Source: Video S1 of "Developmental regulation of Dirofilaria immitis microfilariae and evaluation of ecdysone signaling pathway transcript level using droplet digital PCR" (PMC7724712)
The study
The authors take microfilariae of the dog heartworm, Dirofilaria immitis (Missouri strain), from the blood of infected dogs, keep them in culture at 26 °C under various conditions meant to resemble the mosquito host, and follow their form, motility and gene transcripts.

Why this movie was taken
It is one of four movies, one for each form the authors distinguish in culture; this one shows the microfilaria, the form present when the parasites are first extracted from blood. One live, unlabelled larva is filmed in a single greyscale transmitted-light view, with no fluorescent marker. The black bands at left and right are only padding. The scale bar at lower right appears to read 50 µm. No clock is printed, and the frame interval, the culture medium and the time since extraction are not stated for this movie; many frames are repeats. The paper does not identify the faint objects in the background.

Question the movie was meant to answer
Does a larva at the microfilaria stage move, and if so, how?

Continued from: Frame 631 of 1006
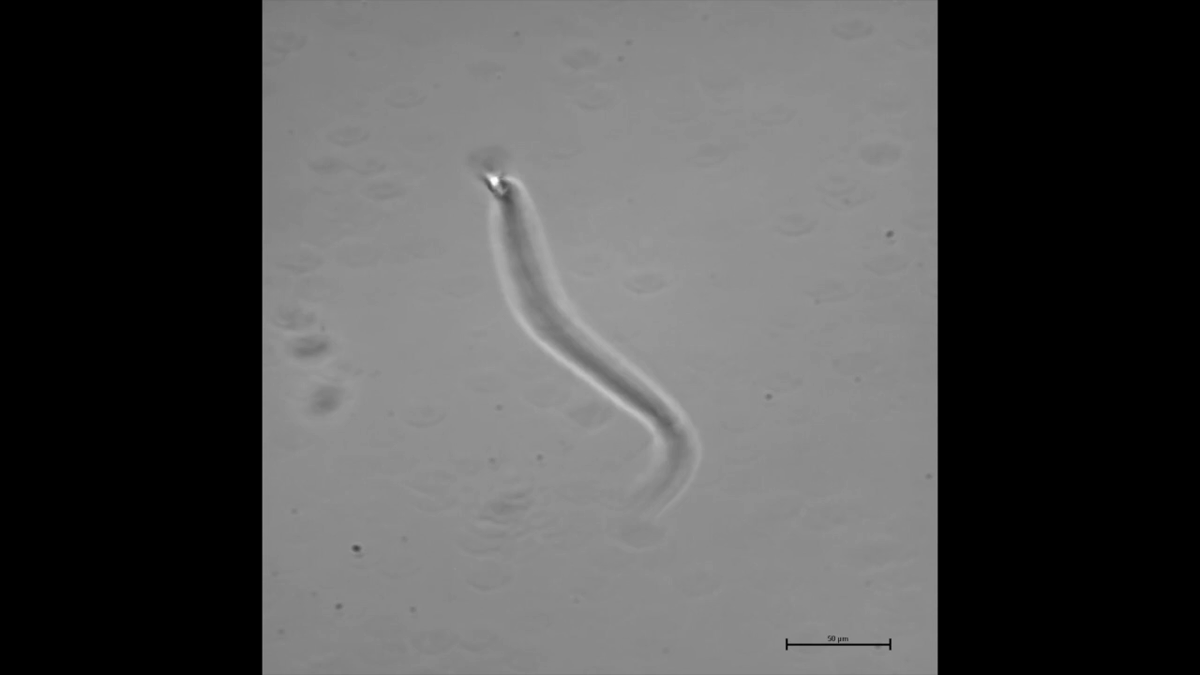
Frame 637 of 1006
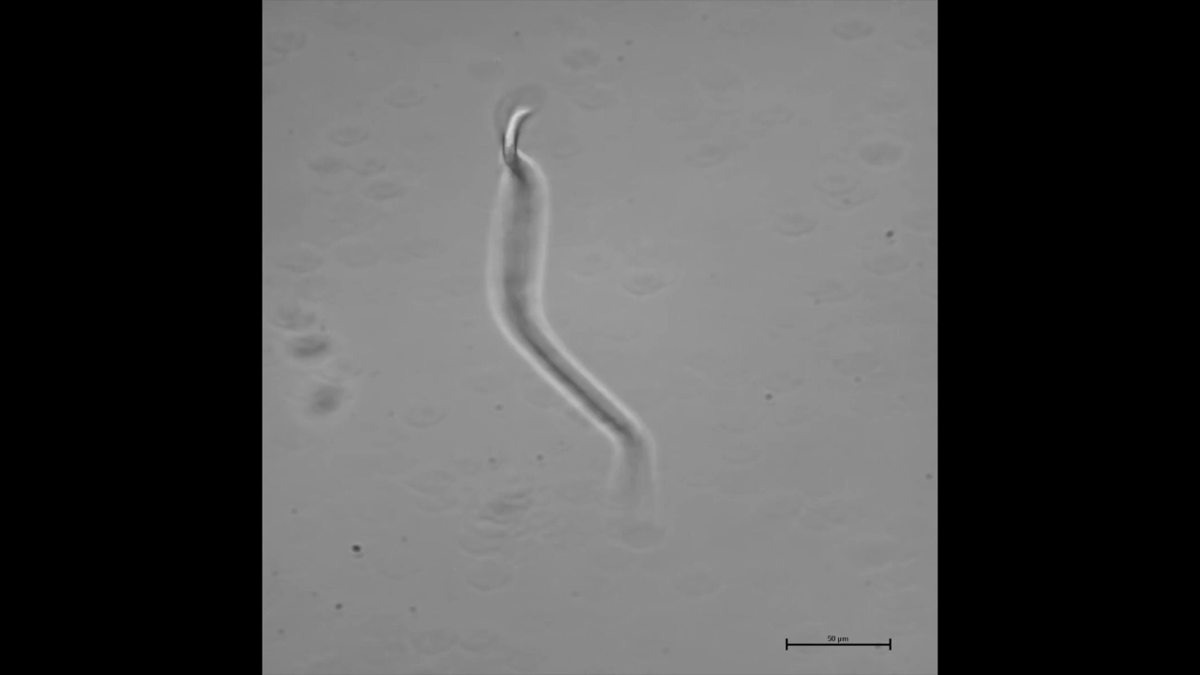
The larva reverses part of the stroke it had just made: it relaxes the curve near the hold and reaches out again, mostly in one quick step. That curve loses about half its angle and swings back by roughly 20 µm, yet stays about 45–50 µm from the held end. Muscle on its inner side has probably relaxed while the opposite side shortened. The opposite curve in the free half tightens slightly, also nearly in place, so this stroke looks like regional switching of tone and shows no travelling bend.

The compact knot at the free tip opens into a slender, curved finger about 25–30 µm long, which supports the reading that the tip had been pointing along the line of sight. It and the straightening body together raise the reach by about 25 µm, to roughly 210 µm, without net travel. The finger looks much thinner than the body beside it mainly because that body is defocused, so its taper cannot identify head or tail.

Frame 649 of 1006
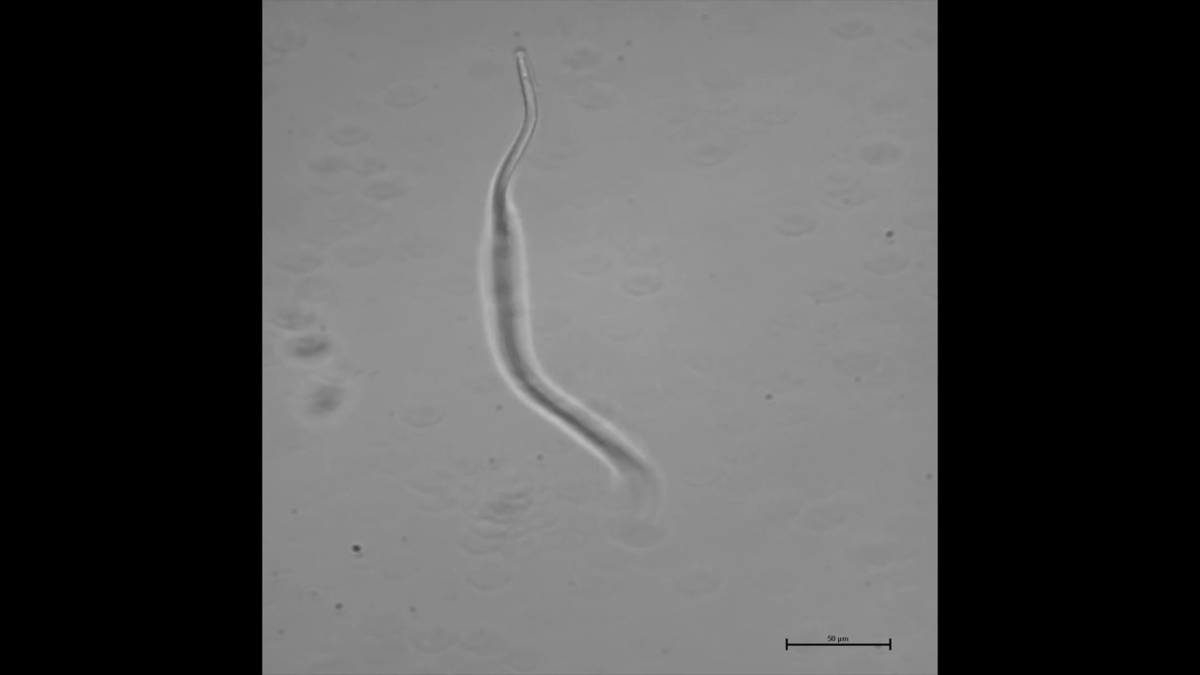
The larva extends its free half and passes a train of alternating bends toward the held end, which stays put, so there is still no net travel. A new curve forms just behind the free tip and moves from about 15 to 28 µm from it, while the opposite curve behind it moves from about 50 to 65–70 µm. Nearer the hold, the two existing bends also shift that way, from about 130 to 100 µm and from 45 to 30 µm away. Several bends moving together, in the same direction as the previous long-travelling turn, strengthen the case for muscle contraction passing along the body, although tilt may exaggerate the distances. The free end would be the head if this is a forward-swimming wave, but a reversing larva still fits.

Reach grows by about 28 µm as the tip unfolds and more body enters focus. The focused part is about 5 µm wide, close to the roughly 6 µm known for this species (PMC3598535), confirming that the thicker mid-body is defocused.

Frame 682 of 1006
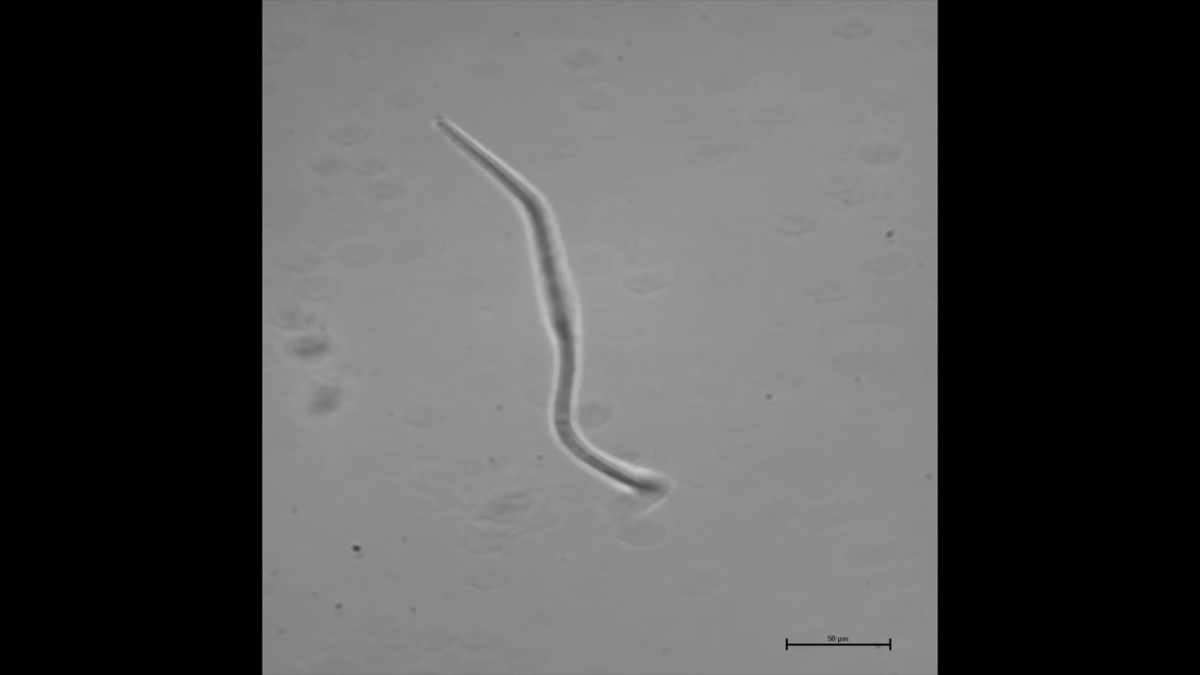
The larva continues to pass a bend from its free tip toward the held end, but the bend then stalls. The curve just behind the tip goes smoothly from about 25–30 to 50–55 µm from it by frame 661, then stays near 55–60 µm while its angle opens. Contraction probably moves along one side and then fades, which supports the previous note's wave direction but does not identify the head.

The opposite curve first tightens, then nearly flattens as the mid-body swings about 60 µm across. Muscle on its inner side is probably relaxing while the other side shortens. As it straightens, a sharp turn appears close to the hold; the mid-body then swings partly back and a curve bent like the earlier one stands about 60 µm from the held end of the body. It could be the same bend arriving or a new regional contraction, since the link is lost during the flattening. A thin strand again runs from that end toward the stationary object.

The hold stays put and reach falls only slightly, so this muscle work still moves the body sideways rather than forward.

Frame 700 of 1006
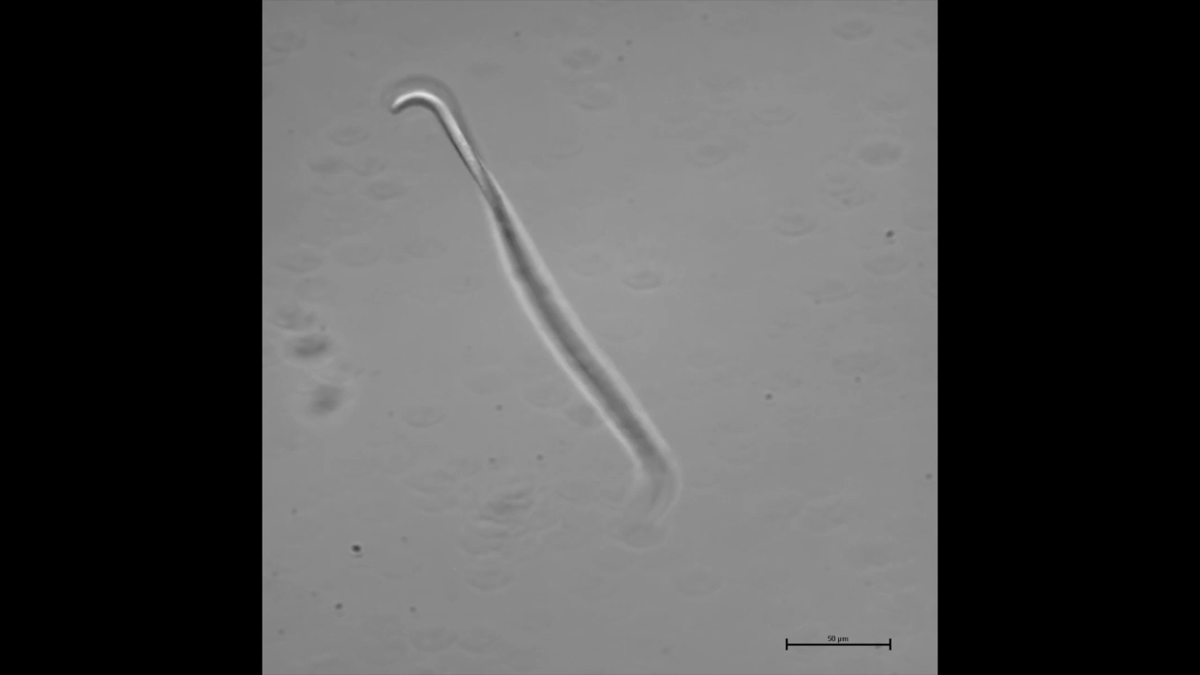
The larva straightens its held half while starting a new stroke at its free tip, which fits a rhythm of alternating contraction that begins there. The bend that had stalled about 60 µm behind the tip disappears, and in one step a bend of the same sense stands 100–110 µm behind it. The stall may therefore have been only a pause, although a faint kink was already present at the new site and may simply have deepened.

The tip then curls into a hook of the same sense, and a shallow opposite curve briefly separates it from the mid-body bend. Muscle is thus probably shortening on alternating sides in successive regions. The hook mainly deepens and broadens 20–30 µm from the tip, so its travel is not yet shown.

The mid-body bend and the curve near the hold flatten mostly in place, probably because muscle tone evens out across the body; neither visibly reaches the hold. Reach rises by only about 15 µm, with no net travel.

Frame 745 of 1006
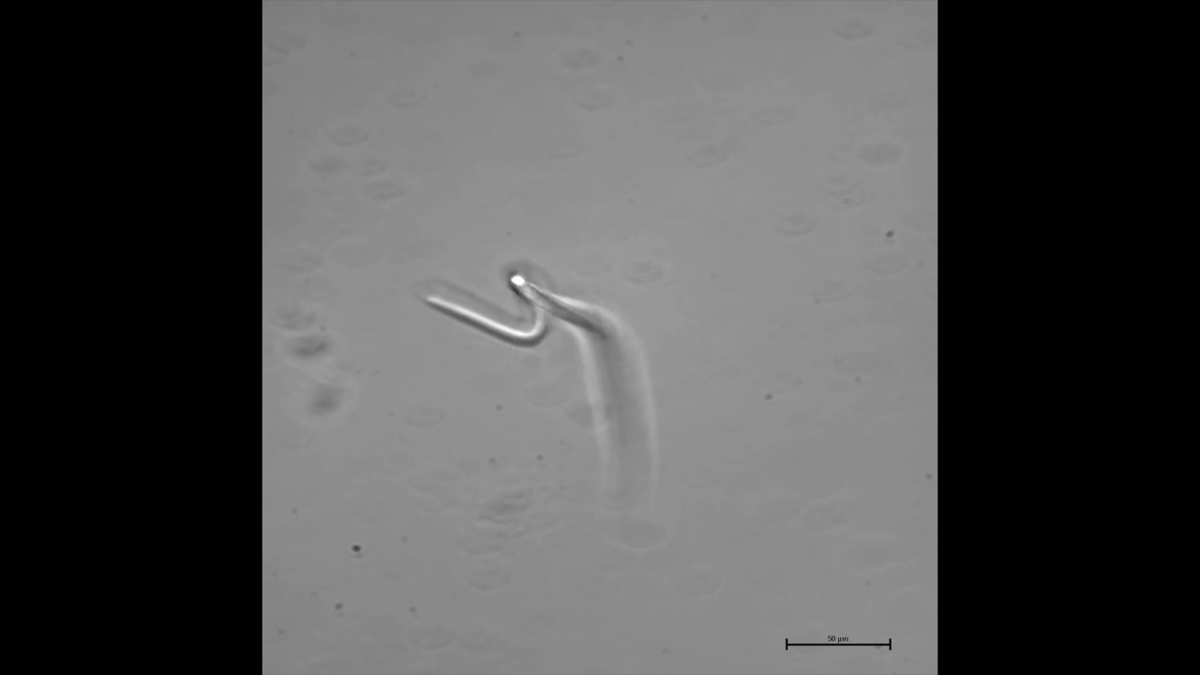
The larva passes the bend it began at its free tip back along the body, followed by an opposite bend, so the previous note's doubt about whether the hook travels is largely settled. The hook tightens into a hairpin and shifts from about 20–25 to 35–40 µm from the tip, pauses, then reaches about 80 µm. The new opposite curve forms behind it and moves from about 10 to 50 µm. Both stay mostly in focus, so tilt alone is unlikely to explain the lengthening limbs. Muscle contraction is probably being handed backward on alternating sides.

The hairpin's bright spot briefly opens into a small loop, which supports the body turning along the line of sight there.

Farther back, the mid-body bend deepens but shifts only about 20 µm toward the hold. Reach falls from about 240 to 150 µm while the held end stays put, so the wave folds the larva without net travel. Head identity remains open.

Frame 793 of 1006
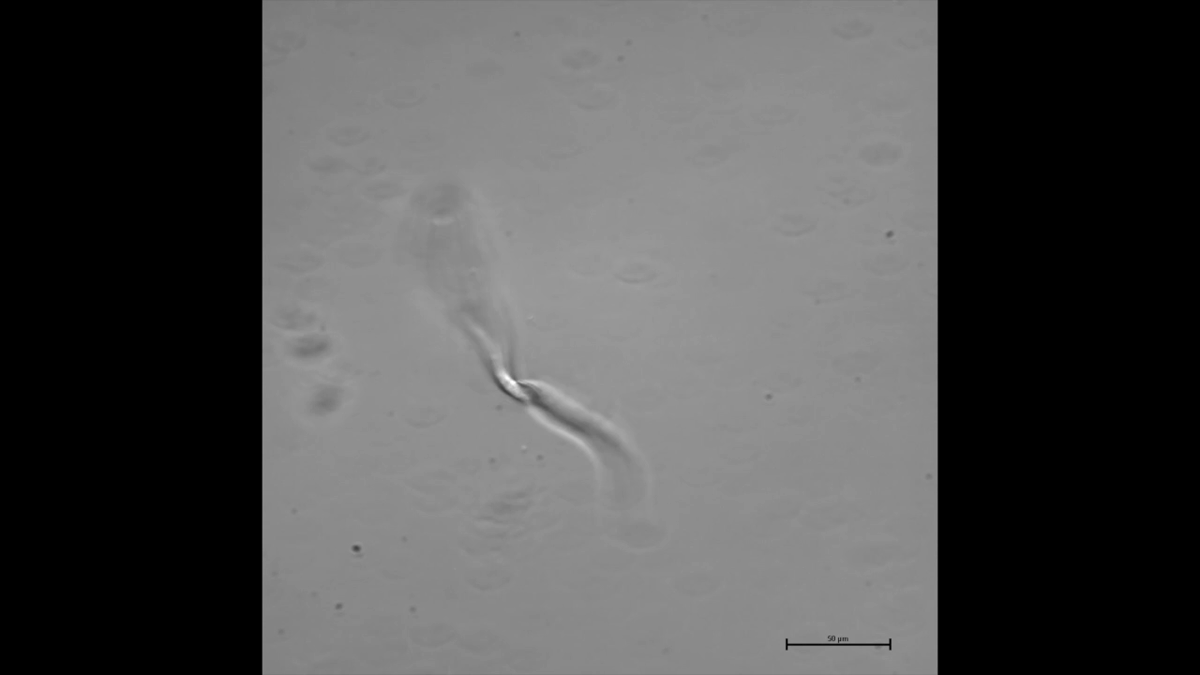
The larva first carries its free-half bends a little farther toward the hold, then starts strokes near the hold that run the other way. The opposite curve shifts from about 54 to 61 µm behind the free tip. In one fast step the held half then straightens and the free half coils into a loop. A sharp turn forms next to the hold and switches sides, leaving a hook. Its bend then moves away from the hold without a break, from about 35 µm at frame 773 to 60 µm at 785 and just over 100 µm at the end, with an opposite curve forming behind it.

Contraction can therefore start near either end, as when other nematodes alternate forward and reverse waves. Wave direction alone cannot identify the head.

The free half tilts deeply out of focus, and its tip turns into a dark blur. The held end curls beside the stationary object, which keeps its place and outline, so the object is probably separate from the larva and is like the many similar faint ovals nearby. Reach recovers to about 190 µm without net travel.

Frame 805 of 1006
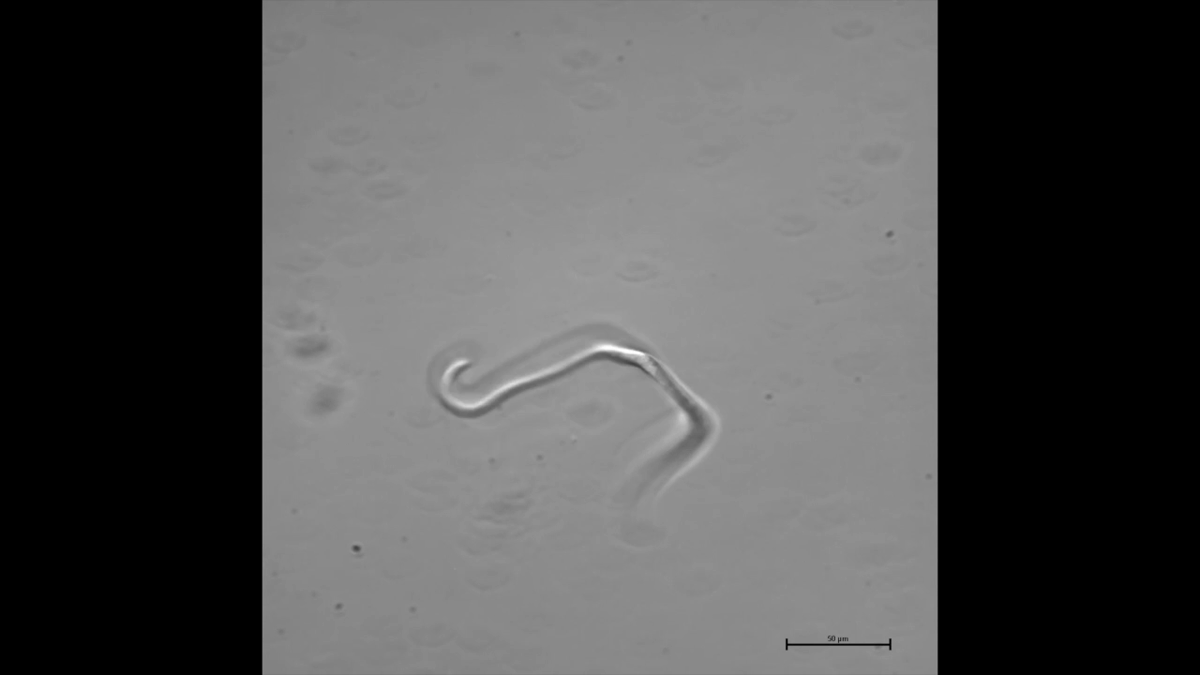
The larva folds its whole body in one continuous sweep, with bends in its two halves moving toward each other. In the free half, a bend shifts from about 60 to 75 µm behind the new hook at the tip and approaches the turn near the hold, which suggests contraction again passing back from the tip. That turn sharpens and shifts from about 45 to 60 µm from the hold, mostly in one step. This fits outward spread from there, though defocus leaves it less certain. The opposite curve between them flattens, probably as muscle on its inner side relaxes.

Reach falls from about 190 to 120 µm while the held end stays put, yet traceable length grows to about 240 µm, so the larva is folding while its free half levels into focus. The dark blur at the free tip gives way to a slender hook, which confirms that the blur was the tip seen far out of focus or pointing along the line of sight.

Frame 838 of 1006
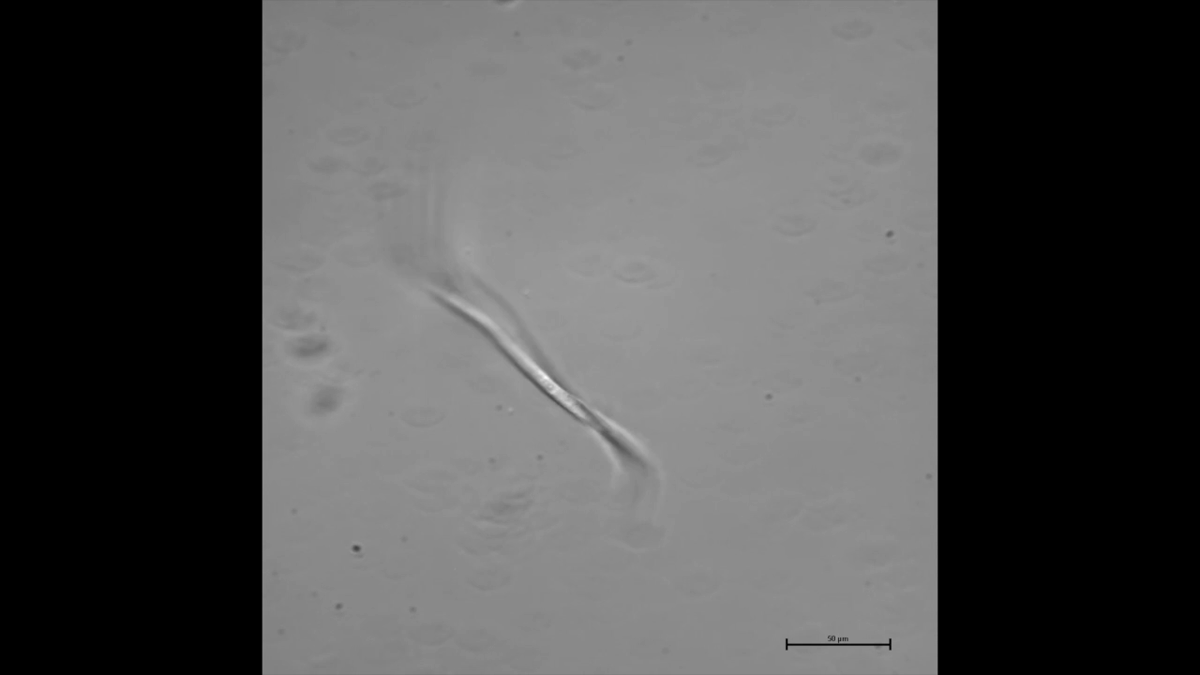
The larva unfolds its whole body in one smooth stroke, and the curves that persist move toward the held end. The turn near the hold opens, then reforms with the same sense, shifting from about 60–65 to 30–35 µm from it. This makes the outward spread I suggested in the previous note look brief or mistaken. The hook at the free tip loosens, and a bend of the same sense then stands about 50–60 µm behind the tip instead of 25–30 µm. Contraction is probably being passed backward from the free tip, although that end is too defocused for exact distances.

The bend between them flattens mostly in place, about 115–125 µm from the hold, probably as its inner muscle relaxes and the opposite side shortens. Reach rises from about 120 to 210 µm without net travel. Only the mid-body stays sharp; the limbs on either side have opposite contrast, so they probably tilt to opposite sides of the focal plane.

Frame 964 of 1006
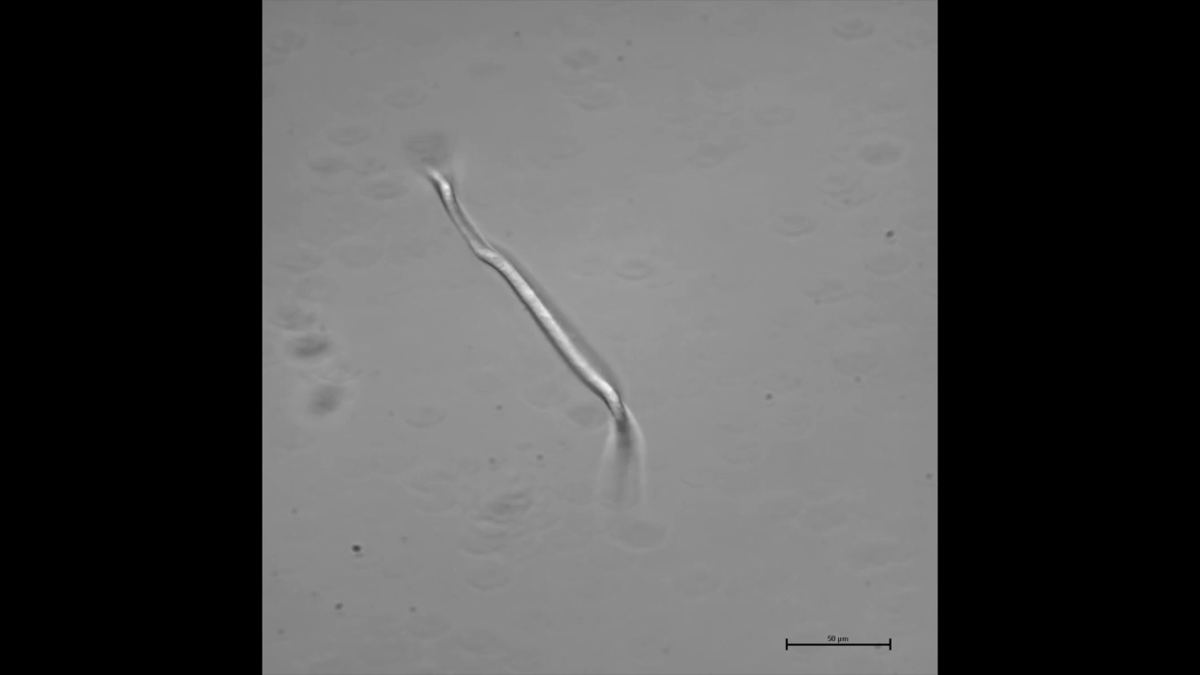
The larva folds its free half back, swings it to the other side, then unfolds almost straight, so strong thrashing continues near the end of the movie without net travel. A broad arch gives way to a sharp turn about 150 µm from the held end, while the limb beyond it lengthens to about 100 µm. The limb then fades, foreshortens and reappears on the opposite side of the body within a few frames, and the turn keeps a bright spot where the body probably points along the line of sight. The larva therefore most likely swings this limb in depth, rather than straightening and bending it the other way.

The reversed bend then moves from about 130 to 75–80 µm from the hold, and an opposite curve follows behind it. Both can be followed without a break, so contraction is probably again passed from the free tip toward the hold. They then flatten, probably as muscle tone evens out, and reach recovers to about 210 µm. While the held end is in focus, a thin strand again doubles back toward the stationary object.

